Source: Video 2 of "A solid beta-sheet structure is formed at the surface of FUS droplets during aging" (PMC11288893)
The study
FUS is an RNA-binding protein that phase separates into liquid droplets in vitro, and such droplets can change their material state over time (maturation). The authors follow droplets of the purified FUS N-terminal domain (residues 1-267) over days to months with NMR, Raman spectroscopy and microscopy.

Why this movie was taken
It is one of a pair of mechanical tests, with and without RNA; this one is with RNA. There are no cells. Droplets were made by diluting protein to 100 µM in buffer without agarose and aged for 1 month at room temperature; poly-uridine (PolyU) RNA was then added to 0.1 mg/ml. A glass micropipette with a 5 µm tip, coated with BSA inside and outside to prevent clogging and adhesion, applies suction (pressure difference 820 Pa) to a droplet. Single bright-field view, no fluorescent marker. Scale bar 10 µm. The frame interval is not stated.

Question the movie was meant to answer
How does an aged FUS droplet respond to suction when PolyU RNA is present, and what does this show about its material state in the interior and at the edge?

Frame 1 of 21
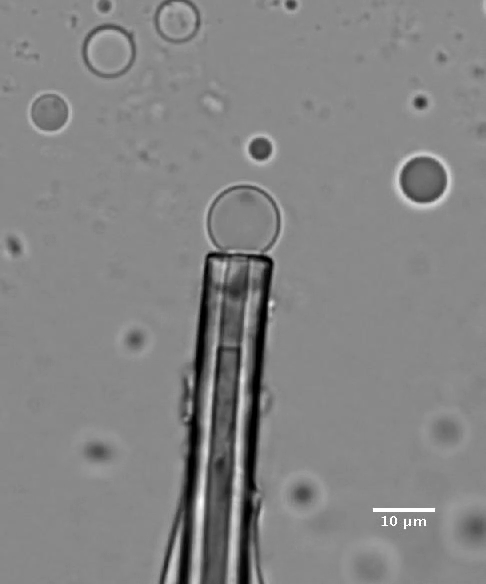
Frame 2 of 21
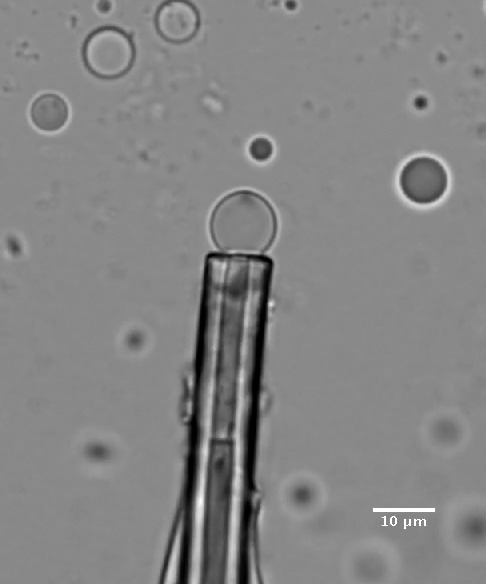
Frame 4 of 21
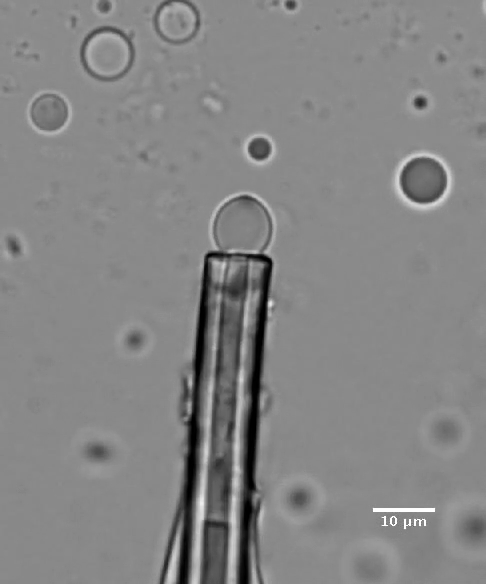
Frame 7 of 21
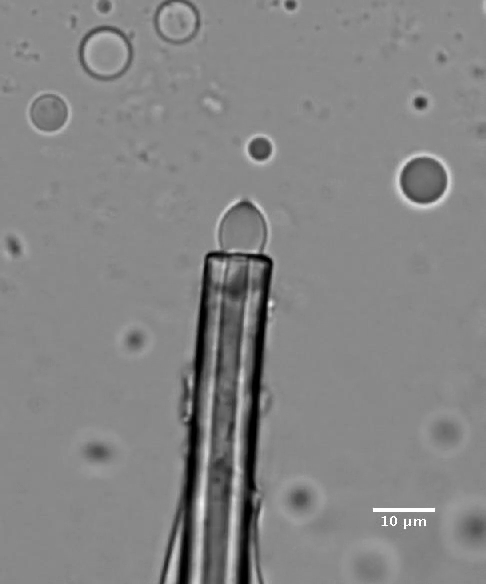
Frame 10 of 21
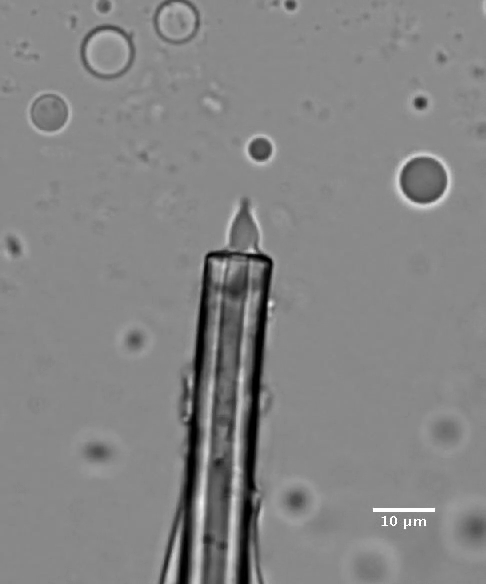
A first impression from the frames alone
The tongue slows as expected for a Newtonian liquid: length squared grows by nearly equal amounts per comparable step. Seen: by eye, the front lies about 15, 30, 34, 43 and 46 µm behind the mouth in frames 1-5. The squared lengths rise by roughly 680, 220, 740 and 230 µm². The two long steps therefore match each other, and so do the two short steps, although the advance in µm shrinks in both kinds. Established: a viscous column under constant pressure in a tube slows in this way because its own growing length supplies the drag. Inference: apart from the alternating frame spacing, the whole slowdown can be explained by column length. No hardening with strain, elastic stop or shear-dependent viscosity of the month-old interior is needed. The notes recorded continued flow but not this law. It would turn the movie into a viscometer once the frame interval is known. Caveats: five points, an inferred alternating interval, and a bore that may taper.

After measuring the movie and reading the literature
Aged FUS plus RNA slows like simple liquid
In one month-old FUS droplet given RNA and sucked into a glass tube, the protein column slows about as much as its own growing length predicts for a simple liquid, though a soft solid creeping toward a distant stop fits the few frames nearly as well.

A month-old FUS droplet with PolyU is drawn into a pipette, and the protein-buffer interface runs down the bore. The first reader claimed that its slowdown is what a viscous column must show, length squared growing evenly in time.

What could not be tested comes first: true timestamps, other pressures, repeats, and an RNA-free front (0 of 1 other movie shows one). Everything rests on one droplet and six front positions, the last at the image edge.

The observation holds. L² rises by 663, 210, 772, 236 and 707 µm²; like steps agree within about 8% while speed halves. The alternating interval is supported without the tongue: late slugs move 11-15 px on 6 of 6 short steps and 41-58 px on 4 of 5 long ones, the exception being 18 px. Video 1 alternates too, but its particle links are too scattered to fix the ratio.

The interpretation is partly supported. With a 1:3 clock, linear growth fails (rms 1.93 µm) and L² fits to 0.43 µm. The best exponent is 1.85, or 1.75 without frame 6, and below 2 for every clock ratio tried. Plain L² also misses the figure's 0 s panel, giving 0 instead of about 7 µm. Adding entry drag repairs both (0.22 µm; 6.4 µm), at the cost of a third parameter.

The serious rival is a soft solid creeping to a plateau near 75 µm. It fits the six points as well. Shrinkage of the droplet outside extends the record to frame 10: 67.8 µm using mean bore area, 66.2 using local area, against 68.2 for L² and 64.2 for creep. This favours flow but does not exclude creep. Strong hardening or a stop within about 60 µm is excluded; shear-dependence is barely tested, since shear rate changes only twofold.

Viscosity is inferred as about 0.3-0.45 Pa·s (0.28-0.60), using Fig. 3f seconds matched by eye, whose two intervals disagree by a third. A review lists 0.7 Pa·s for FUS. The √t form further suggests that the protein drags on the glass, since a lubricated column should advance nearly linearly (PMC12146704).

The paper reports complete, tenfold faster aspiration with RNA and shows stills; its supplement adds nothing on aspiration. I found no length plot or viscosity. Droplet sizes in the paired movies differ about twofold in diameter by their own bars, so the speed ratio is not a viscosity ratio.

The law is known; its use on this droplet is a modest new case.

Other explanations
1. Viscoelastic creep to a plateau (about 15%): fits six points at rms 0.21 µm with three parameters, plateau about 75 µm, as well as L²+entry. Against: frames 8-10 volume lengths exceed its prediction by 1.0-3.6 µm depending on frame and area used, and it gives 9 rather than about 7 µm at the 0 s panel. Not excluded.
2. Weak bore taper, mild shear effects or entry drag shifting the exponent from 2 to about 1.85 (likely present as modifiers): area per step rises from about 14 to 16.5 µm²; entry drag alone suffices.
3. Lubricated plug or fixed downstream resistance (below 3%): predicts linear L; rejected (rms 1.93 µm).
4. Suction or capillary back-pressure changing during the run (about 7%): pressure is not recorded in the movie. Tabulated FUS tension, 3.1 µN/m, would give only a few Pa of 820.
5. Frame-spacing artefact as the whole cause (about 3%): it explains the alternation; with equal spacing no power law fits (rms 1.6-2.7 µm); the slowdown is also present among long steps alone.

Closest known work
Nearest opened: PMC12146704, aspiration of frog nucleoli. It states that a wetting Newtonian fluid gives L_p ~ √t and a non-wetting, solvent-lubricated one nearly linear L_p. Same: the law itself. Different: nucleoli showed the linear form; no FUS, ageing or PolyU.
PMC12289542 (opened), review: aspiration values for LAF-1 RGG, N protein + RNA, synapsin and others; FUS 0.7 Pa·s by optical tweezers and 50 Pa·s at 6 h by particle tracking; no FUS aspiration value seen in the passages read.
PMC9563586 (tried, not available): Wang et al. 2021, condensate viscosity by micropipette; content not checked and likely the method's origin.
PMC9522849 (search opening only): simulations in which RNA prevents ageing-related change in FUS condensates.
PMC11288893 (source, opened): qualitative.
Left as new: only that one aged, PolyU-treated FUS-NTD droplet follows roughly this law, with an approximate viscosity.

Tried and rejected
Main-movie background and blob tracking as a clock: inconclusive. First Video 1 particle linking: medians near 0.5, dominated by static features. Video 1 circle fits failed, replaced by chord and top edge. No front visible in the Video 1 bore. Power-law fits with n of 2.5 or more in a check and the free-step fits in a check at n of 2.5 or more did not converge; checks are used. Claim from my first version now withdrawn: that the volume test clearly beats creep; it does so with mean bore area but only partly with local area. Also corrected: the 18 px slug step belongs to a long interval, not a short one.

